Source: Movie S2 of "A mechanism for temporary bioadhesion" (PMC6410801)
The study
The authors ask which molecules the marine flatworm Macrostomum lignano uses for temporary attachment to surfaces and release from them. They study two large proteins, Mlig-ap1 and Mlig-ap2, partly by RNA interference (RNAi) in adults whose tails were amputated and left to regenerate.

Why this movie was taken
It is the control for the RNAi movies. It is a live observation of a control worm after 9 days of tail regeneration; controls received Luciferase dsRNA or no dsRNA, and the caption does not say which was used here. Live movies were made with a Leica MZ16 F microscope. No fluorescent marker or stain is mentioned. It is a single view labelled "RNAi control", with the worm pale on a dark background. A transparent tube-like object enters from the right; it is not labelled, but is probably the pipette used to handle or disturb the worm. No scale bar or clock is visible in the frames supplied, and the frame interval is not stated.

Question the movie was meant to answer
How does a control worm with a regenerated tail behave on the substrate, including when it is disturbed?

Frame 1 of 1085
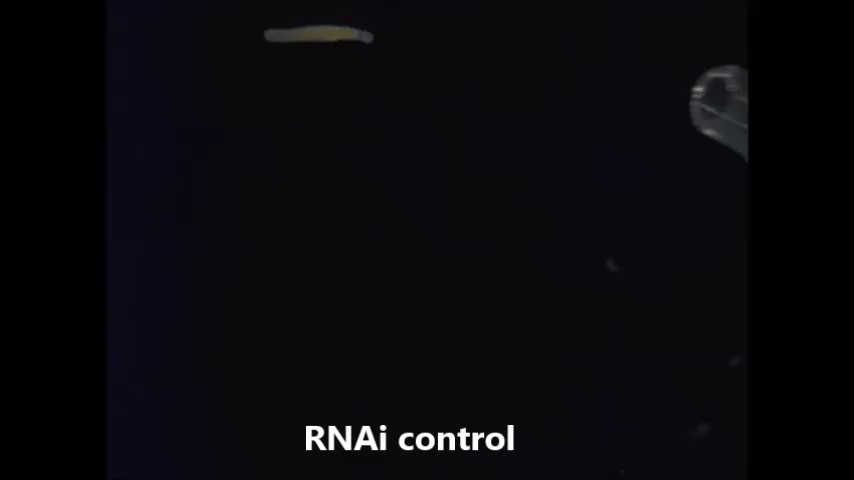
The animal is a millimetre-scale flatworm that must hold onto sand grains and let go again within moments. Other work shows that it glides on a ciliated epidermis, while body-wall muscle bends, stretches and shortens it (PMC7053086). An intact tail plate carries about 130 adhesive organs, each built from three cells. An adhesive gland cell secretes the glue, a modified epidermal anchor cell bears the microvilli that ring the gland openings and carries the load, and a releasing gland cell is thought to supply the detaching factor. In the published model, Mlig-ap2 sticks to the substrate and Mlig-ap1 links it cohesively to the anchor cell's microvilli (PMC8621496). In other regenerating worms, adhesive gland cells numbered about 85 after eight days and about 127 after ten (PMC4890501), so this nine-day tail may still be slightly short of the full set. This control asks whether such a tail, with both proteins undepleted, can grip under disturbance and still release.

At present the worm looks intact and undisturbed: its body is elongated and only gently curved, not contracted, and the probable pipette is well away from it. The yellowish midbody is probably gut with ingested diatoms, flanked by paler ends without obvious gut contents. At this magnification the adhesive organs are not resolved, head and tail cannot be assigned securely, and one frame cannot tell attachment from gliding or rest.

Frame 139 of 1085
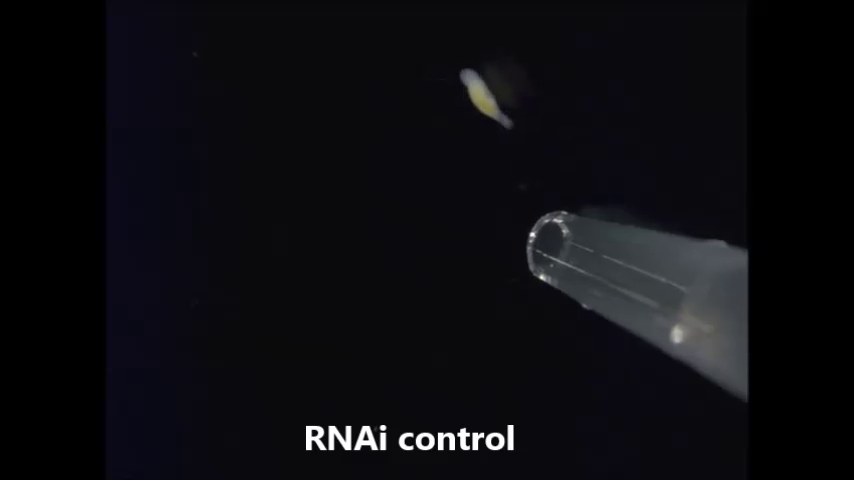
The worm first travels and then fastens itself by its rebuilt tail plate. Between about frames 71 and 89 its narrow end advances nearly half a body length past specks that keep fixed spacings, and so probably lie on the dish. The broader end leads, as in ciliary gliding. At 89, with the pipette now close, the advance stops, and the narrow end then stays within a few percent of body length of one spot to 139. This fixed end, and the tail-borne adhesive organs known from other work, make it the likely tail, an assignment not possible at first.

The hold is tested at once. After slow bending of the head to about 119, the body is blurred at 123 and by 125 has flipped to the far side of its tail, while the tail stays put. The pipette is still and does not touch the worm, so a water jet is the likely cause, though no flow is visible. By 139 the worm is about 30% shorter and stouter, as expected if longitudinal body-wall muscle contracts, though tilting out of plane could add to this. The load of the swing probably passes through the Mlig-ap1/Mlig-ap2 glue to the anchor cells.

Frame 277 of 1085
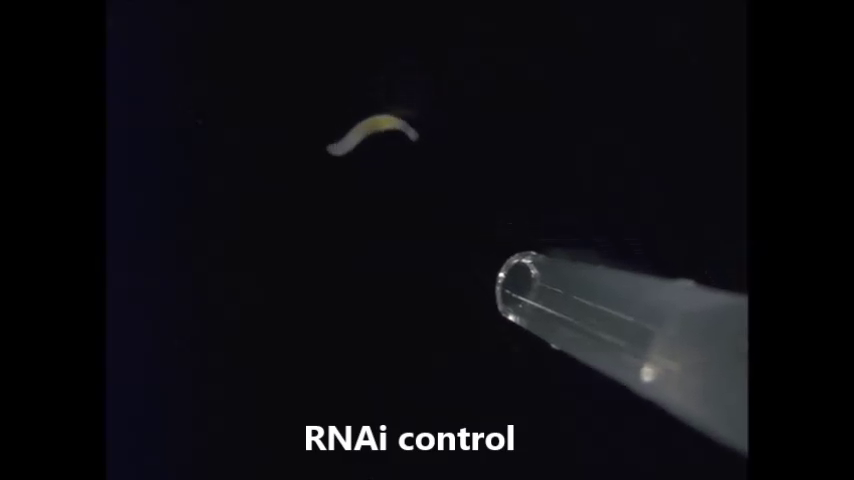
The worm now probably shows both halves of temporary adhesion: it lets go, moves on, and fastens again. Its tail keeps its place on the dish, judged from specks with fixed spacing, until about 155. The head then reaches forward, the body lengthens from about two-thirds of its full extension, and by 183 the tail has followed by more than a third of a body length. This advance is smooth, head-first and begins without any sudden push, so voluntary release followed by gliding or a looping step fits better than loss of grip.

A sudden swing follows at 183–187, probably a water pulse, and carries the tail about a fifth of a body length farther. The glue may not have been set, or may have slipped, but the tail is fixed again by 187 and stays so to about 217. The same sequence then repeats: the tail advances by a quarter of a body length between 217 and 239, holds while the body is thrown to the far side at 241–245, and moves again by about a quarter between 267 and 277. Over the interval the tail travels roughly a body length. Whether releasing glands freed the glue each time cannot be seen. Shortening after the pulses and lengthening before each advance fit longitudinal muscle contracting and relaxing, with tilt as a possible contributor.

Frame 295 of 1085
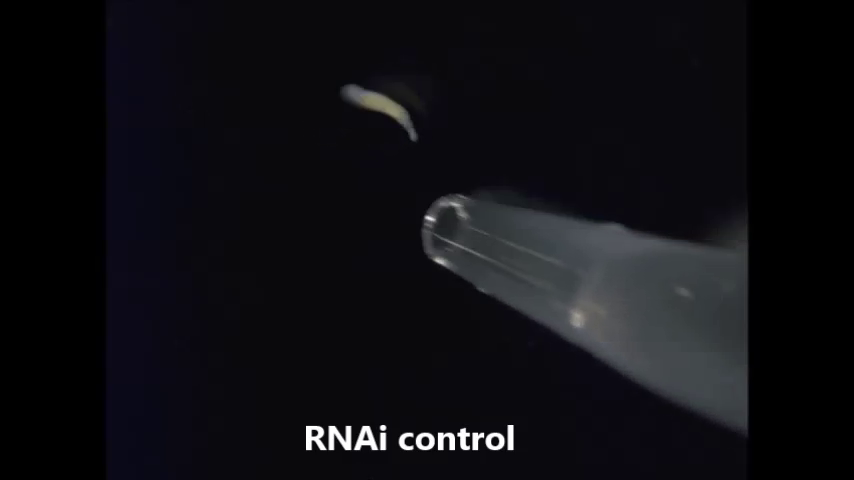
The worm's rebuilt tail keeps its hold through a fresh disturbance, the clearest sign of anchorage so far. Up to frame 289, with the pipette still, the head slowly curls and extends around a nearly fixed tail tip. This is probably the worm's own body-wall muscle bending it, so not every head movement needs a water jet.

The response changes abruptly once the pipette advances at 292. The midbody is smeared by fast motion, and by 295 the body has swung away from the pipette and trails from the tail like a flag, while the tail tip stays within a small fraction of a body length of its earlier place. The pipette does not visibly touch the worm, so a water pulse is likely, although none is seen. The region just ahead of the tail is drawn thin, as expected if drag pulls against the adhesive organs. The shorter body could be a contraction reflex or tilt out of plane. The worm does not release in this interval.

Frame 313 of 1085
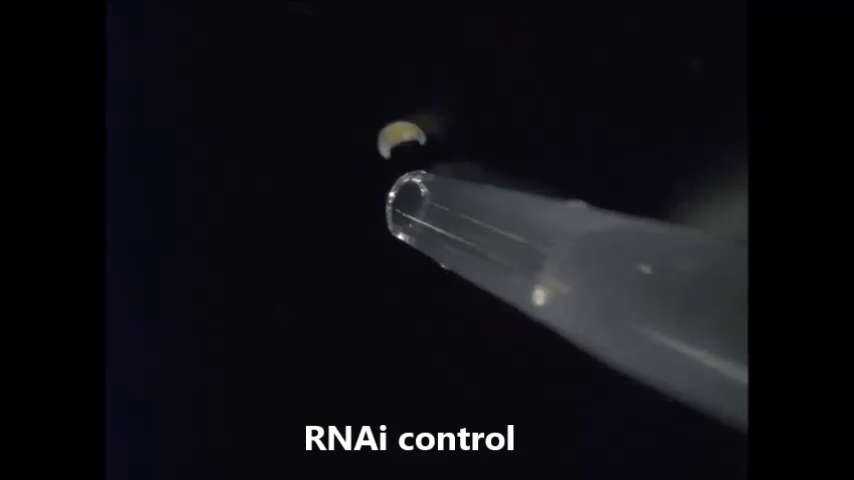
The worm keeps its rebuilt tail in place while it probably contracts actively, shortening and curling its head round toward the pipette side. Up to frame 301 the body loses its trailing, flag-like posture and becomes shorter and stouter. By 304 it has folded into a C, and the curl then tightens slowly to 313. Because this later bending continues while the pipette is nearly still, and runs toward it, a push from a jet explains it poorly. Stronger contraction of longitudinal muscle along the inner side of the curve would explain it better, although suction into the pipette or recoil after a water pulse could contribute.

The tail tip drifts by only about a tenth of the extended body length, and the drawn-out region just ahead of it becomes blunter, as expected if drag on the adhesive organs eases or tail muscle shortens. The attachment therefore probably still holds, leaving the body free to contract around it; no release is visible.

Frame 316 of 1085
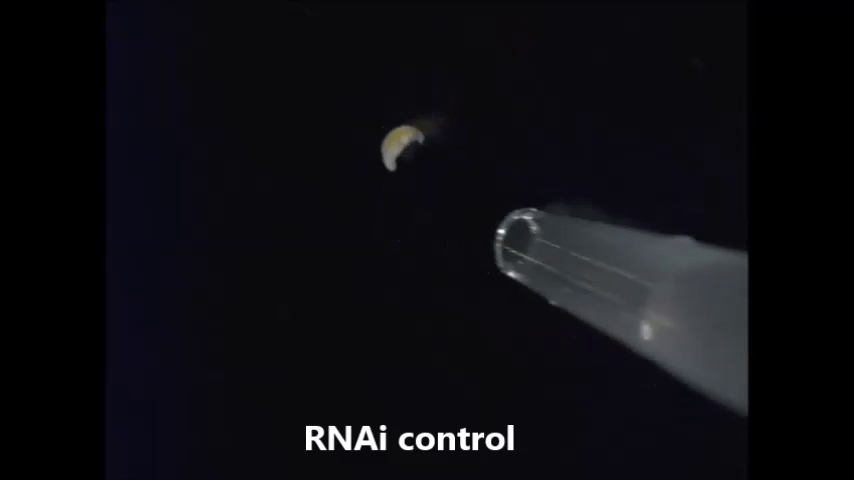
The worm keeps its rebuilt tail anchored and begins to uncurl from its tight C, so the contraction of the previous interval is probably easing. The head end reaches farther out and its tip shifts by perhaps a quarter of the curled body's span, while the tail tip stays almost in place. The forebody also becomes longer and slimmer, as expected if longitudinal muscle along the inner side of the curve relaxes, perhaps with circular muscle squeezing the body longer.

The pipette withdraws rapidly at the same time, without visible contact. Because the head moves in roughly the same direction, water drawn along by the retreating tip could contribute to the extension. Either way, the tail is not carried along, which favours continued attachment, although this is a weaker test than the earlier flag-like swing. The worm neither glides away nor visibly releases, so the movie has not yet shown whether it detaches by choice once the disturbance ends.

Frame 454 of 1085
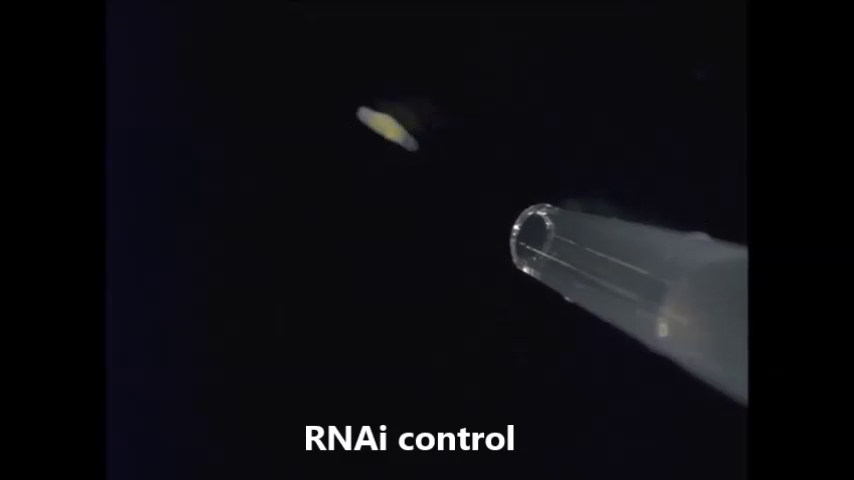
The worm's rebuilt tail stays anchored through several disturbances, so the adhesion outlasts a single pull. The tail tip stays within about a tenth of the extended body length of its place on the dish, while the head swings through a much wider arc around it.

Two kinds of movement alternate. Three times, at about 348, 398 and 450, the head is flung within two or three frames to point away from the pipette. Such speed fits a water pulse dragging the body downstream, though no water movement is visible. Between these moments the forebody bends back more slowly, into a C or an S at 333, 385, 431 and 445, probably because longitudinal muscle on the inner side of the curve contracts once the load eases. Backflow could help. Posture does not simply follow pipette distance: the worm is bent at 397 with the pipette near, and is thrown straight at about 450 while the pipette hardly moves.

By 454 the body is straight and extended from its tail. Such repeated loading would test both the glue's substrate bond and its link to the anchor cells. Brief release and reattachment at the same spot cannot be excluded, but no lasting detachment or gliding is seen.

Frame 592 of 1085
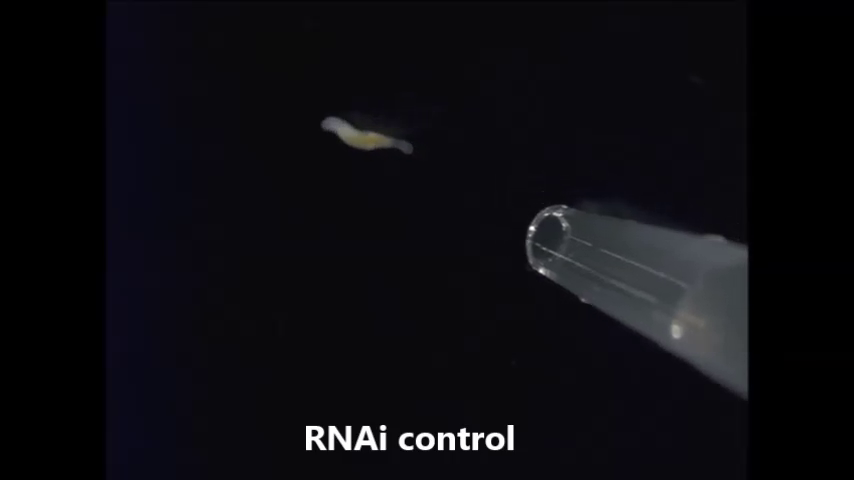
The worm's rebuilt tail probably keeps its grip while the free body bends back and forth around it. The tail tip stays within about a tenth of the extended body length of its earlier place, as the head end alternates between hooking round in a C and reaching outward.

Only one swing is abrupt: near 496 the head end blurs and is thrown away from the pipette, as a water pulse would do. From 523 to 569 the pipette barely moves, yet the body goes gradually from C to S and back to C. Muscle-driven bending is more likely there, although weak water movement from a still pipette could contribute.

By 592, with the pipette farther back, the worm is about a third longer than at 454 and thin just ahead of the tail plate. Longitudinal muscle has probably relaxed while circular muscle squeezes the body longer; the opposing bends suggest longitudinal contraction on opposite sides at different levels. Such stretching could be searching or pulling before release, but no detachment or gliding is visible.

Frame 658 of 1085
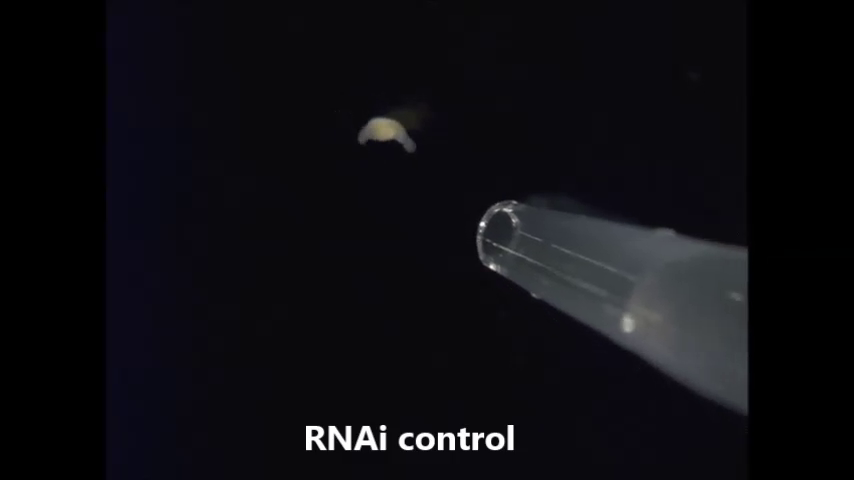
The worm keeps its rebuilt tail fastened while its body swings between two states, so the glue's hold probably tolerates pulls that keep changing direction. The tail tip stays within about a tenth of the extended body length of its place. At 603 and 647 the body points straight away from the pipette, broad in front and drawn thin just ahead of the tail plate, as expected if a water pulse loads the adhesive organs. Between and after these moments it folds into a C (614, 658) or an S (636), more likely from longitudinal muscle contracting on one side as the load eases.

By 647 the worm is about a third shorter than at 592, probably contracting, though tilt could add to this. The earlier stretch was not followed by visible release, which weakens my suggestion that it was preparing to let go. Pipette position varies too little to separate pulses from the worm's own bending, and no flow is visible. Brief detachment and re-gluing at the same spot remain possible.

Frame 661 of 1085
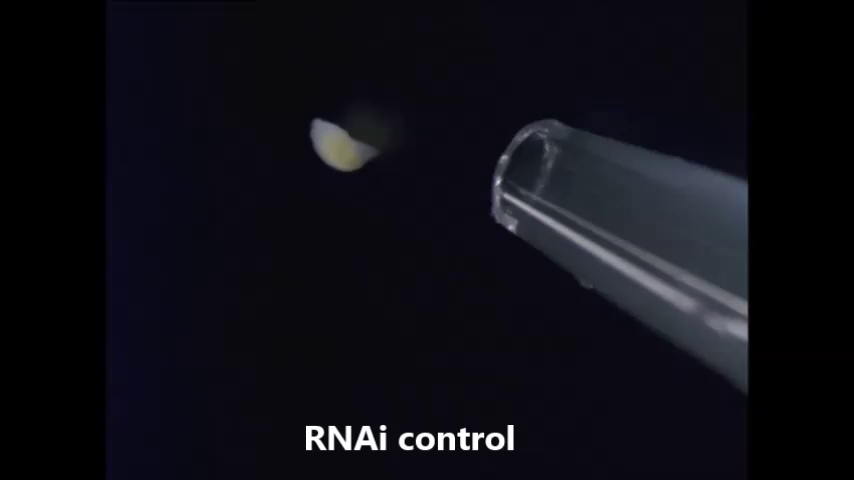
The worm's behaviour cannot be followed across this interval, because the movie almost certainly cuts to another shot between frames 659 and 660. Before the join the worm holds its C-shaped bend with little change. At the join, body posture, pipette size and angle, and illumination all change at once, so the displaced tail is not evidence of release, nor the thicker body of contraction. The new shot may show a later trial, or even another control animal.

In the new shot the worm is bowed and stout, its narrow end, probably the tail plate, on the pipette side and its broad end directed away. That posture would suit a body held by the tail and loaded by a water pulse, but longitudinal muscle shortening one flank could also produce the bow. From 660 to 661 the worm hardly changes, so attachment here is untested: the tail's anchorage must be judged afresh, without counting the earlier hold as continuing.

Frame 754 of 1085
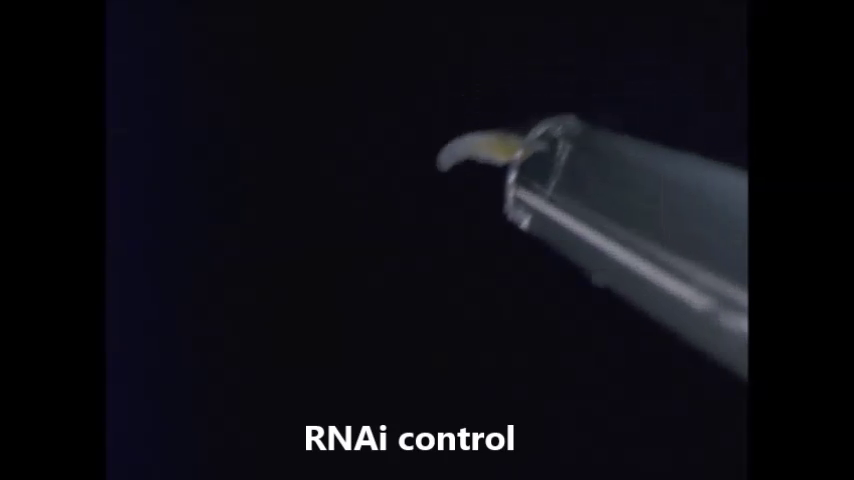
The worm bends repeatedly through this shot, and the pipette is then pushed up to or over its tail region. Up to 707 the body goes from a bow through an S to a tight hook, with the gap between tail and pipette nearly constant. Longitudinal muscle contracting on one flank probably makes these bends. Worm and pipette shift together across the field while clearly apart, so this displacement more likely comes from moving the view or dish than from release and gliding.

At 723 the body straightens, pointing away from the pipette. The gap closes between about 725 and 731 because the pipette advances rapidly by more than a body length, while the worm moves much less. The gut-bearing midbody is then seen at the rim, and by 745 the narrow tail shows through the glass. Up to 754 the pale head end and midbody project progressively farther from the mouth, and the worm becomes clearly longer than at 661, so longitudinal muscle has probably relaxed, perhaps aided by a pull. The tail may lie behind or beneath the glass, be drawn in by suction, or be glued to it. Neither release nor continued substrate attachment is shown.

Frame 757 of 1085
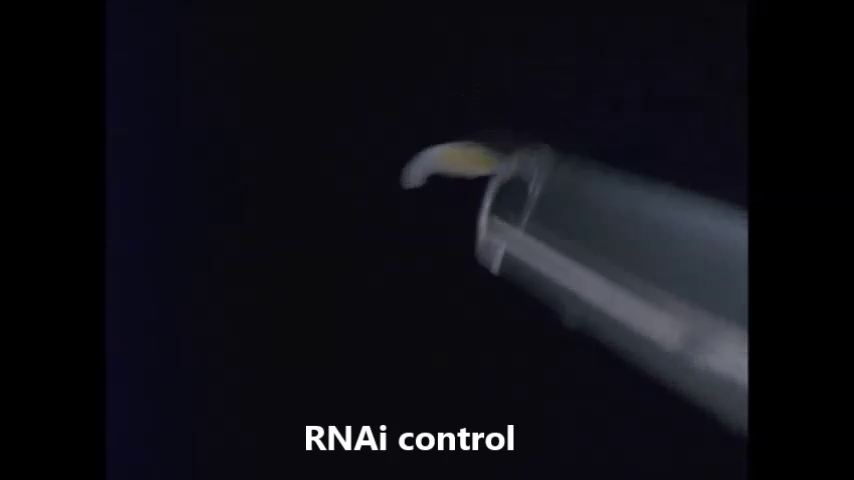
The worm's tail region still overlaps the upper part of the pipette mouth, but the worm is probably not being carried. Worm and pipette shift in the same general direction, as they also did earlier in this shot when they were clearly apart, so a moving view or dish explains the shared part. The pipette's lower lip also drops farther than the worm, and the two do not move as one rigid scene. The head stays outside, gently hooked, and more of the gut-bearing midbody projects beyond the glass.

This fits a tail fixed to the substrate while the pipette is drawn back from in front of or around it, possibly with longitudinal muscle relaxing as the body lengthens. A tail glued to the glass and slipping, or held by suction, would be expected to follow the pipette more closely, though neither is excluded in so short a time. Neither bond nor release is visible.

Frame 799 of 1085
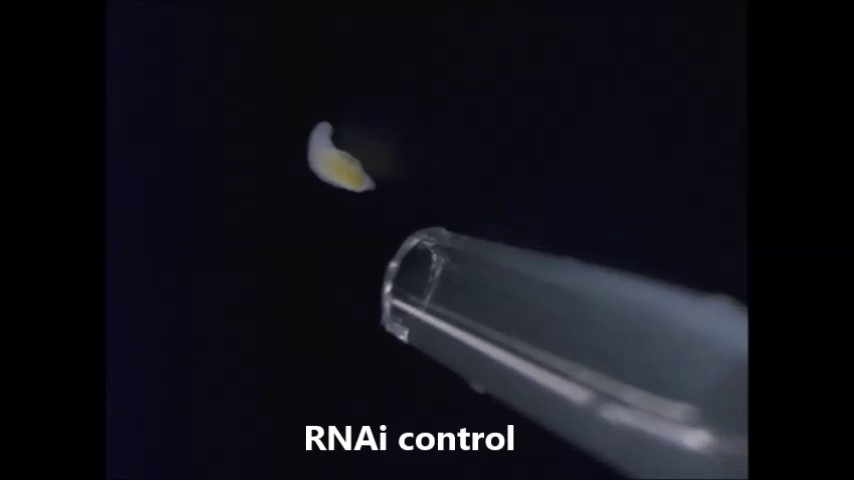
The worm swings its forebody from one side to the other about a steady tail region, probably by switching longitudinal muscle contraction between flanks. The head stays hooked to one side through 771, passes through a straight posture at 778 and bends to the opposite side by 792, changing little to 799. The straightened body at 778 is shorter and stouter than the hooked body at 764, consistent with contraction, although tilt could contribute. No abrupt swing occurs and the pipette sits nearly still relative to the tail, so a water pulse is not required, though none can be excluded.

Before this, between 757 and 763, the pipette drops away and leaves the whole narrow tail visible and clear of the glass. The tail does not follow, as expected if it was fastened to the substrate and had only overlapped the pipette in depth. From 764 onward, tail and pipette shift together by over half a body length with their spacing nearly constant, which suggests a moving view or dish rather than gliding. The tail may be glued to the substrate, but no strong pull tests it here.

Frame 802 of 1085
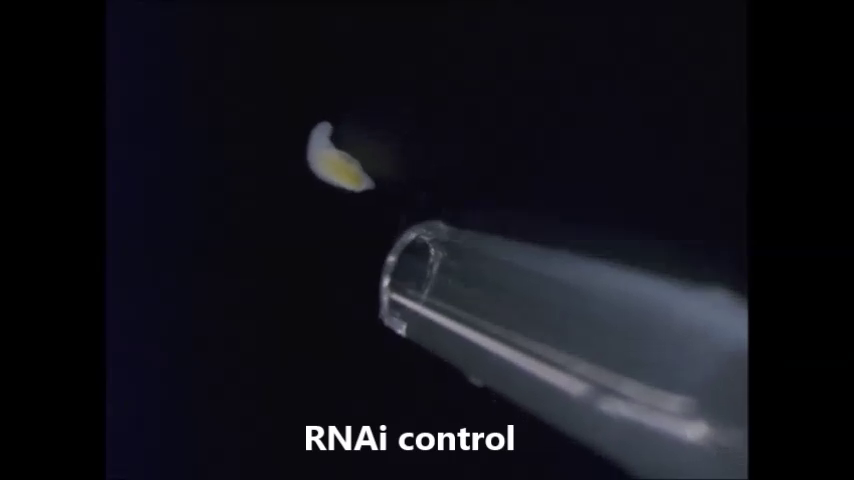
The worm holds its posture, with the forebody still hooked to one side and the tail region in place, so the longitudinal muscle on the inner flank is probably keeping a steady contraction. Neither body length nor curvature changes visibly.

Only the pipette moves, shifting slightly toward the worm by less than a tenth of a body length, and the tail does not follow. That small independent movement makes it unlikely that the worm is glued to the glass or carried by it. The worm also shows no flinch or downstream swing, so there is no sign of a strong water pulse. A tail glued to the substrate would stay put like this, but so would an unattached worm resting in still water, so the hold is not tested here.

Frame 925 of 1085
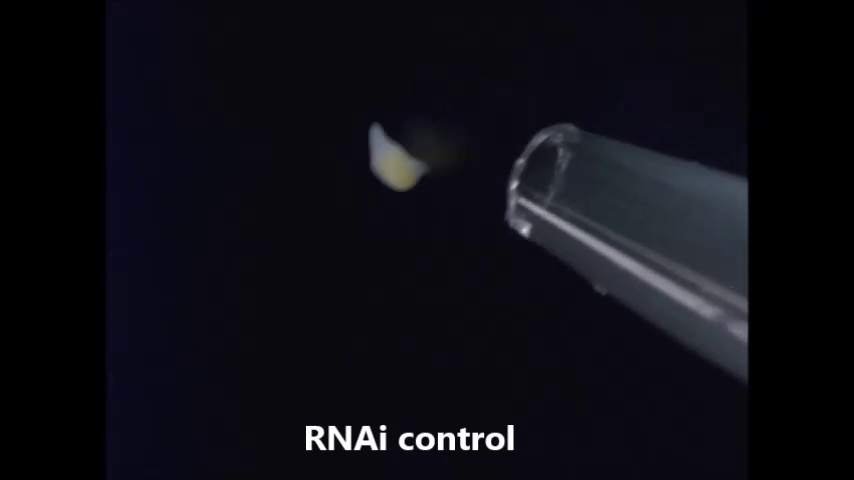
The worm holds on by its tail while water probably pulls it in opposite directions. Between 802 and 803 the pipette jumps by nearly a body length without motion blur, probably a small edit, but the worm's posture and tail position hardly change across it. To 843 the head unhooks and straightens. At 847–849 the body is abruptly thrown out from the pipette, lengthens by about a fifth, and the region ahead of the tail plate is drawn thin, while the tail tip stays within a few percent of body length of its place. This fits an outward water pulse, though no flow is visible.

From 859 to 863 the body swings the other way: its longer pale end, the probable head, now reaches nearly to the pipette mouth, as suction would cause, and the narrow tail end remains within about a fifth of a body length of where it was. By 871 the head points away again, and further reversals follow, compact at 884 and outward at 905. Active bending could contribute. Because the probable tail also keeps its distance from the pipette within about a fifth of a body length, their shared shift suggests a moving view.

Pulls in both directions test the glue more fully than a one-way jet. The stout body at 925 may be contracted or tilted out of focus. Brief release during the inward swings remains possible.

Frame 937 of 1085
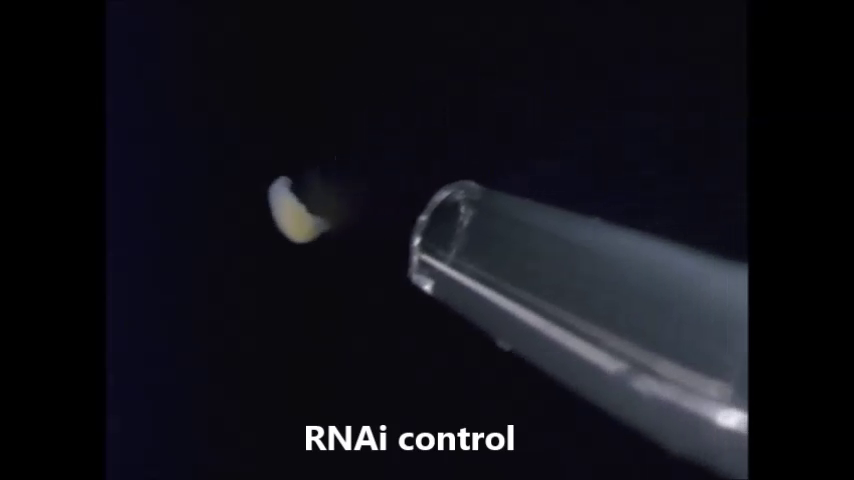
The worm probably curls its forebody with its own muscles while its tail region stays in place relative to the pipette. It first bunches up at 927, when the narrow tail end almost disappears against the body, probably through brief longitudinal contraction or a tilt out of plane. By 931 the tail end projects again. By 937 the body forms an open C, and the pale, probable head tip turns inward toward the pipette side. Longitudinal muscle shortening along the inner flank would explain this curl. An outward water pulse would not, although weak suction could help.

Worm and pipette cross more than a body length of the field together, with the tail-to-mouth distance changing by only a few percent of body length. A moving view explains this better than gliding or release, which would change that spacing. The worm makes no fast downstream swing, so the glue is not strongly loaded and its hold is not newly tested here.

